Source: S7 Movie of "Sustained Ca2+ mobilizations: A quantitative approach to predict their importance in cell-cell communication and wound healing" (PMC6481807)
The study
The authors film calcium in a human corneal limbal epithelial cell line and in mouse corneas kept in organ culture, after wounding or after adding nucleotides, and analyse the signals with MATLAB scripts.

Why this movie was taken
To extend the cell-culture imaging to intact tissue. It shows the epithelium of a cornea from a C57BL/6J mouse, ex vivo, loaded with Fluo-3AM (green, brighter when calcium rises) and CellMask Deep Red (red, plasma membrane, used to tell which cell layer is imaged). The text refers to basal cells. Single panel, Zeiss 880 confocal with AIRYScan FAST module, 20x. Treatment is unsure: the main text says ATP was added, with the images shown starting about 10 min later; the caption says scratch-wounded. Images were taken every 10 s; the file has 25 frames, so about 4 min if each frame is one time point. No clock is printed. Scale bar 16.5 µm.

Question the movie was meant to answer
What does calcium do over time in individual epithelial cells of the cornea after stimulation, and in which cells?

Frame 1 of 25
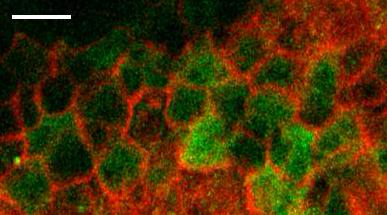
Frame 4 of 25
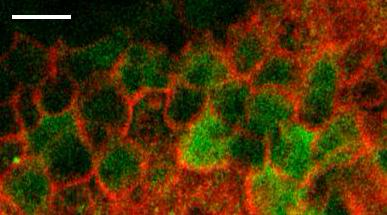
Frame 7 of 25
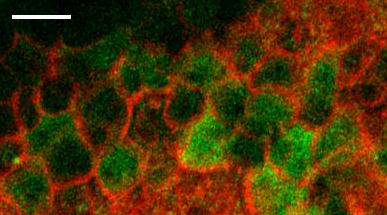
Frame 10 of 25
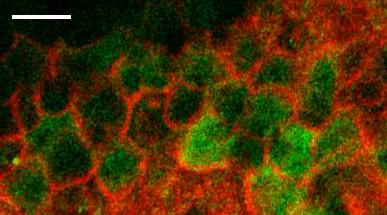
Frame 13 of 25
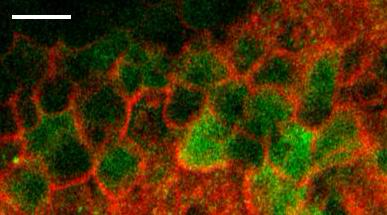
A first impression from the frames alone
Calcium events cluster around one dark, membrane-filled cell that may be damaged. Seen: three of the four reported Fluo-3 events are in cells touching or almost touching this dark cell. They are the fading upper-left neighbour of the triangular cell (frames 1-4), the rounded cell at lower left (frames 7-8) and the paired profiles just above (frames 5-9). The strong responder of frame 19 is about one cell farther away. The dark cell has almost no Fluo-3 and holds a persistent internal CellMask structure. Known: leaky or dying cells lose small dyes, let membrane dye reach internal membranes, and can release ATP. Inference: this cell could be a local, intermittent source of ATP, so apparently random single-cell firing may have a spatial focus. The events are few and two are weak, so chance clustering is quite possible.

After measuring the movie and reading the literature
Calcium flickers near one dim corneal cell
In a four-minute movie of mouse corneal cells, three of four calcium events occurred beside one dim cell, but an ordinary cell nearby fits as the centre equally well or better, and nothing measured shows that the dim cell is leaking or dying.

The claim needs two things: events that gather around one cell, and damage in that cell. Damage cannot be tested here, since there is no viability dye, no ATP sensor and no second cornea. The gathering can be tested, and the result is suggestive but not specific to that cell.

Seen: four calcium events. The upper-left neighbour of the triangular cell is already fading in frames 1-4, the round cell brightens at frames 7-8, the paired profiles brighten weakly in frames 5-9, and another cell flashes at frames 19-21 (+14% to +54%). CellMask does not rise with them. A scan of all time windows, calibrated on CellMask noise, picks out the same four.

Three of these four lie beside the dark cell: 3 of its 5 neighbours were active against 1 of 22 other cells (p 0.013). This favours the claim. But the focus was chosen after seeing the events. When any cell may be the focus, p ranges from 0.03 to 0.28 with the definition of contact and the counting of the pair, and an ordinary cell above the triangular one is an equal or better focus. Events with a visible onset alone give 0.61, and all changing cells give 0.62. Event size does not depend on distance. Two similar dim, CellMask-rich cells had no event cells beside them, although they sit at the edge with few measured neighbours.

The dark cell is dim but not empty: Fluo-3 is twice the tissue-free background, and seven of 28 other cells are as dim or dimmer. Its interior holds more CellMask than five of six neighbours and a lasting patch, which favours the claim. But the dye does not increase and Fluo-3 rises slightly, whereas laser-damaged corneal basal cells take up membrane dye progressively. A different section level would give the same picture; that is inference.

In three culture movies, none showed more events around poorly responding cells, and S3 showed fewer; ordinary neighbour clustering was present in two. These are weak controls.

The paper shows this field in Fig 9, marks the fading and flash cells but not the dark cell, and calls its ex vivo data insufficient for event probability. The nearest known result is calcium waves from a laser-disrupted corneal cell, unaffected by apyrase. Epidermal basal cells cluster without injury.

Verdict: real, sparse events; a post hoc focus is the likeliest account (about 65%), ordinary local clustering next (22%), a damaged source unlikely (8%).

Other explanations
1. Real local clustering without a damaged source, about 22%. For: focus-free clustering p 0.038 for the reader's four; cells 13 and 14, adjoining, are both fading at the start; neighbours share event rates in S2 and S3. Against: p 0.12 when the pair counts once; the events are mostly well separated in time and no spread between them is seen.
2. Dark cell permeable or dying and releasing ATP now and then, about 8%. For: adjacency count, internal patch, higher core CellMask than most neighbours, lower or flat CellMask trend unlike the tissue. Against: Fluo-3 retained above background and rising, no CellMask uptake, equal focus at an ordinary cell, no events seen around two similar cells. Stable dye after earlier damage is not excluded. If ATP was in the bath, as the main text says, a local source would be harder to see (inference).
3. Focus or drift makes the events, about 5%. It does explain slow ramps, such as cell 6, where CellMask itself scored 5.5. Against it for the transients: no CellMask counterpart. The frame 1-4 decay lacks an onset and the pair event is weak.

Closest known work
Nearest: PMC11023258 (passages opened). Laser disruption of one corneal epithelial cell, mouse or human, triggers calcium waves, often with oscillating calcium; apyrase did not reduce them. Same: damaged corneal cell as source. Differs: imposed injury, prompt wave, no ATP requirement. Left as new would be only a spontaneous damaged cell that seeds intermittent events, which this movie does not establish.
PMC9939765 (passages opened): laser-damaged corneal basal cells take up membrane dye increasingly during the scanning; the dark cell's core did not increase.
PMC9117764 (passages opened): ex vivo cornea, basal events near wounds, clusters of adjacent cells, nerve-adjacent activity; another kind of focus.
PMC10778404 (passages opened): basal and wing cell events in wounded mouse globes.
PMC7061093 (passages opened): cells next to 1-2 photodamaged gastric cells raise calcium; the dead cell is expelled.
PMC10140546 (passages opened): mouse epidermal basal cells, 66% single-cell and 31% clustered events; signalling cells cluster without injury.

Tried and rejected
Simple shuffle p 0.004 and uncorrected contact p 0.001-0.025: not accepted as proof because the focus was chosen afterwards; corrected in checks. First transient detector flagged noise-level cells 1 and 25, and its list gave p 0.67; the all-window scan with CellMask noise reference was better and agreed with the reader's events, which goes against my reading. Choosing foci only among dim, CellMask-rich cells favours the claim (0.005-0.045), but the class was built around this cell. First test in other movies included scale-bar and caption pixels; repeated with these masked and the agonist wave excluded. Matching arrowheads to cells was by eye.

